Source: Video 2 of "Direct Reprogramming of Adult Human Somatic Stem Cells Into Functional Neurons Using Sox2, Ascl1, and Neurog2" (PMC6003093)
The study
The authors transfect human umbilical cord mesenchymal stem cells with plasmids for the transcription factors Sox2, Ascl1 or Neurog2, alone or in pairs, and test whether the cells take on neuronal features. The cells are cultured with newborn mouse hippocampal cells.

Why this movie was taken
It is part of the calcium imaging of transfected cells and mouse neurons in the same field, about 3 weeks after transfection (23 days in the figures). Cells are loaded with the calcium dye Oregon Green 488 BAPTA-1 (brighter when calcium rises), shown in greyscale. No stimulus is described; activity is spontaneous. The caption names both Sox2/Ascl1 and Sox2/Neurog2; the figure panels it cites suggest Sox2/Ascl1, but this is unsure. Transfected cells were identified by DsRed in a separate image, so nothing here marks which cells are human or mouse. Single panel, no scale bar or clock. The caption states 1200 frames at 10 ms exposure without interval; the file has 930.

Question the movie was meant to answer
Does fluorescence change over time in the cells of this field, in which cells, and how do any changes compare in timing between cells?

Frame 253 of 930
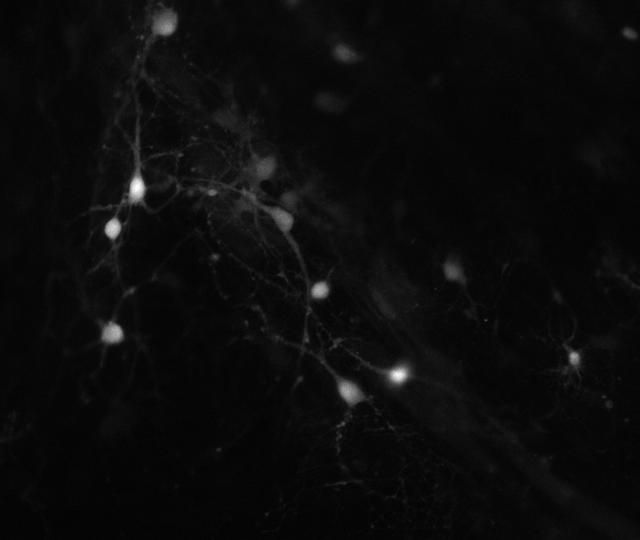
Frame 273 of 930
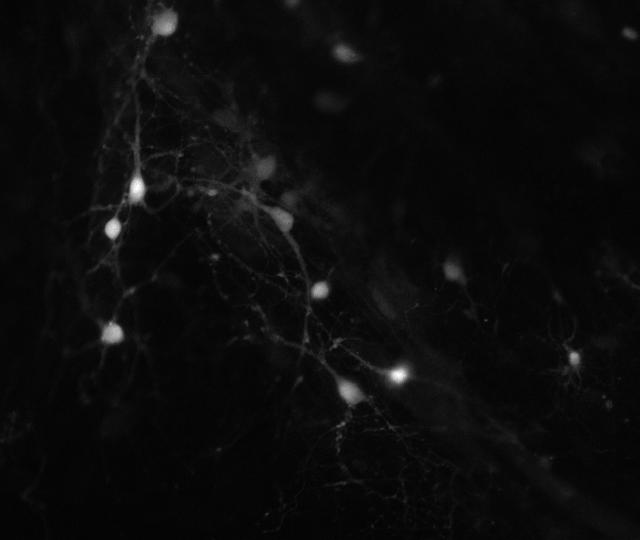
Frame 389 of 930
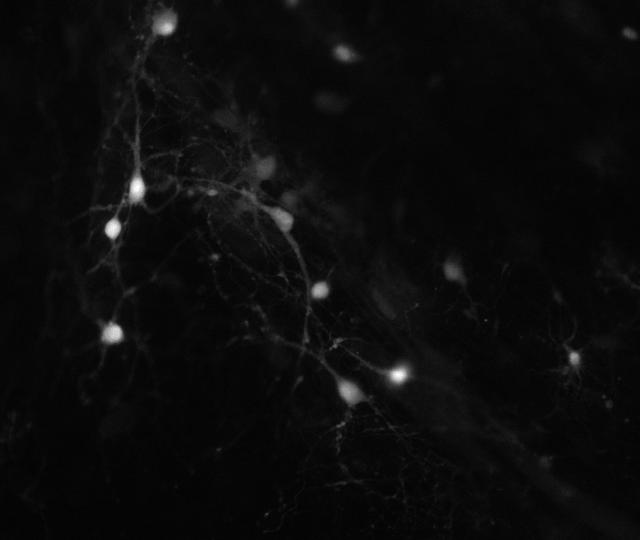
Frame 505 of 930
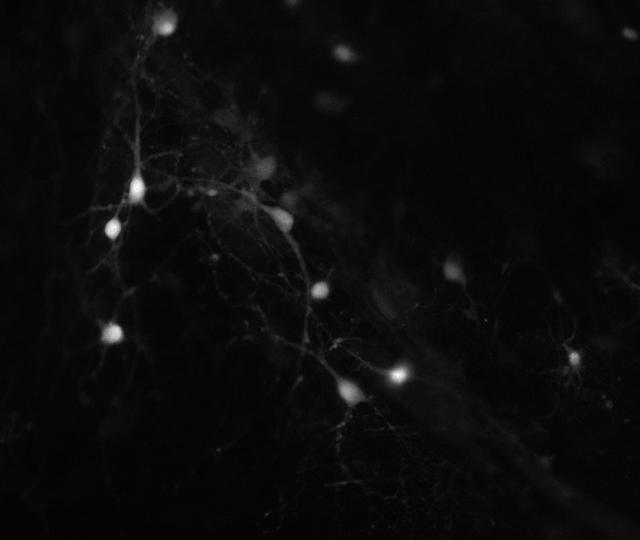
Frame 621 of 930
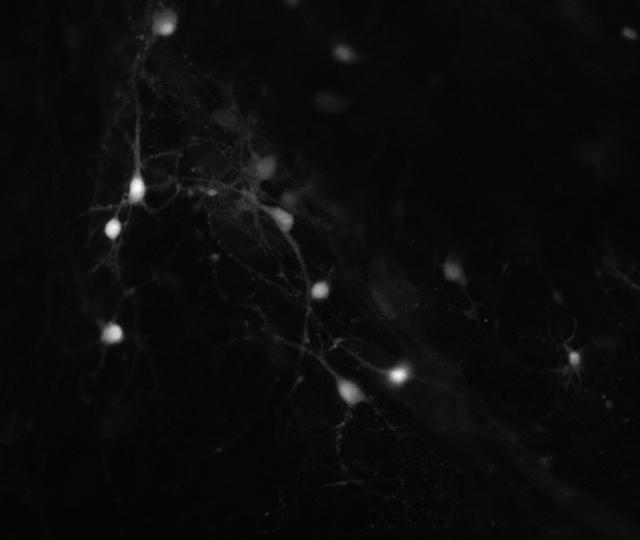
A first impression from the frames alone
The same group leads both large events, but the two large neurons join only in the second. Seen: the far-end and out-of-focus cells rise first near frame 239 and again near frame 733. The somata of the apical-dendrite neuron and the lower neuron stay within about 1% of rest through the whole first event, then rise abruptly from about frame 745. Known: bursts in cultured networks often begin in a subset of excitable cells and spread only above a threshold. Inference: the culture may have an easily fired first tier and a high-threshold second tier. Residual calcium left from the first event could have facilitated transmitter release, so the second burst crossed the threshold. With two events this could also be chance or an unseen input.

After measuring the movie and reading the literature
Same leaders, but big neurons join only once
In a small culture of mouse neurons with one reprogrammed human cell, the same three cells started both large calcium events, but two large neurons stayed silent in the first and fired only in the second, although the starters' signal before they joined was no larger than it had already become in the first.

No cause can be tested in this movie: it has two large events, no voltage, drugs, stimulation or cell typing. What it can show is who starts each event and who follows.

The observation holds. Of 13 cell bodies measured, the same three rise first in both large events, at frames 239-241 and 731-733. The bright cell's place in the first event rests on a small step. The resemblance includes fine beaded processes; first-step maps correlate at 0.88. Three cell bodies, the apical-dendrite neuron, the lower neuron and one not listed by the first reader, show no step in the first event and switch on at 745-747 in the second. This is a tested negative: injected 2% steps are found in 96-100% of trials, never-clipped pixels agree, and drift is 0.1 pixel or less. Single spikes below 1-2% would be missed.

The interpretation is partly supported. Two tiers fit. A fixed threshold on accumulated leader signal does not: up to the last frame before recruitment the leaders had risen 0.66-0.79 as far as at frames 257-261 of the first event, and 0.26-0.44 of its peak, when nobody joined. Three measurements soften this. At equal delay the leaders were as strong or stronger in the second event. Their level including residual calcium was above that at 257-261, though below the first peak. Correcting for dye saturation raises some ratios to 0.95. An early-rate threshold therefore survives. Residual calcium was present, but it was higher during the first event without recruitment, so facilitation alone is weak. Inhibition, unseen input from beyond the top edge, and chance remain untested.

Between the events, L3 steps in six of six small events, L2 and the induced neuron in five of six, and the large neurons in none; the far-end leader is borderline in two.

The other movie repeats only the general kind: four cells clearly step in two small events before a full event of all 14, but its second large event has no visible leader.

The paper shows this field in Figure 3G-I and plots only the induced human neuron, whose two rises match mine. It stresses synchrony within 15 ms. Here leaders precede that cell by 6-14 frames, but one field does not refute pooled data.

Leaders, state-dependent thresholds and inhibition limiting recruitment are published; the nearest is PMC6554329. What is left is one cell-resolved example of the same start with opposite recruitment: a new case of a known kind.

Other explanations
Percentages overlap; mechanisms can combine.
(a) Residual-calcium facilitation (first reader), about 15%, untested. For: leaders, L2, L3 and iN 15-31% of F0 above rest before event 2 except bright cell +5%; beaded processes +21-23%, larger first step there (25-30% against 17-19%). Against: calcium was higher in event 1 without recruitment; fluorescence decay in dye-loaded cells is slow and does not measure release; seven seconds is long for ordinary facilitation (established knowledge); the Video_1 full event followed only few-percent precursors.
(b) Unseen input from outside the field or focus, about 30%, untested. For: two leaders sit at the top edge and may be relays. Against: no new process visible before 745, but unlabelled axons are not excluded.
(c) Inhibition by first-tier or middle cells in event 1, about 15%, untested. For: L3 rose more early (9.4% at 253 against 2.0% at 741); L3, L2 and iN rise to 743 was 0.42-0.52 of event 1 at 257-261. Against: dye correction lifts that to 0.51-0.71, similar to the leaders; iN and L2 are equal at equal lag (iN 2.0 against 2.2%); no transmitter data.
(d) Early-rate or coincidence threshold, about 25%. For: stronger first 12 frames in event 2. Against: later rates in event 1 were higher.
(e) Chance, about 25%: with two events it cannot be excluded.
(f) Artefact, below 3%: saturation, drift and splicing checked.

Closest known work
Nearest opened: PMC6554329 (passages): bursts start at distinct zones and recruit the network; threshold depends on the state of excitability; leaders at an array edge may be relays. Same: early sites, state-dependent threshold, edge caveat. Differs: electrodes, whole-network events. Left as new: one cell-resolved example of the same leader pattern followed by opposite recruitment of three identified somata. PMC3704672 (opened): stable burst leaders on electrode arrays; no silent followers. PMC3795681 (passages): facilitation, depression and adaptation explain series of network spikes with GABA-A blocked; events all-or-none, no partial tier. PMC6742722 (passages): GABA-A receptors slow recruitment and reduce coverage; pharmacology on multi-unit data. PMC10170002 (passages): evoked reverberation in small hippocampal cultures, asynchronous release and slow depression; no leader tier in the passages read. PMC1857824 (found, not opened): broad burst statistics in hippocampal culture. Searches covered titles and abstracts only.

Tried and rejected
Saturation hiding event-1 rises: rejected with unclipped pixels and injected steps. Drift or repeated frames: rejected. Extra visible source before recruitment: none in the residual map. My own first wording, that leaders were at half: narrowed, because the map slope runs 0.50-1.01 with the frame chosen and leader somata give 0.66-0.79. Beaded processes as a pure leader readout: dropped, since they also step in the small events. Small events as wholly leader-free: narrowed, far-end is borderline in 2 of 6. Dendrite regions: unusable, crossing fibres. A regular 6 Hz wave train: not claimed, steps irregular. The third leader step near 889: too close to clipping to count.

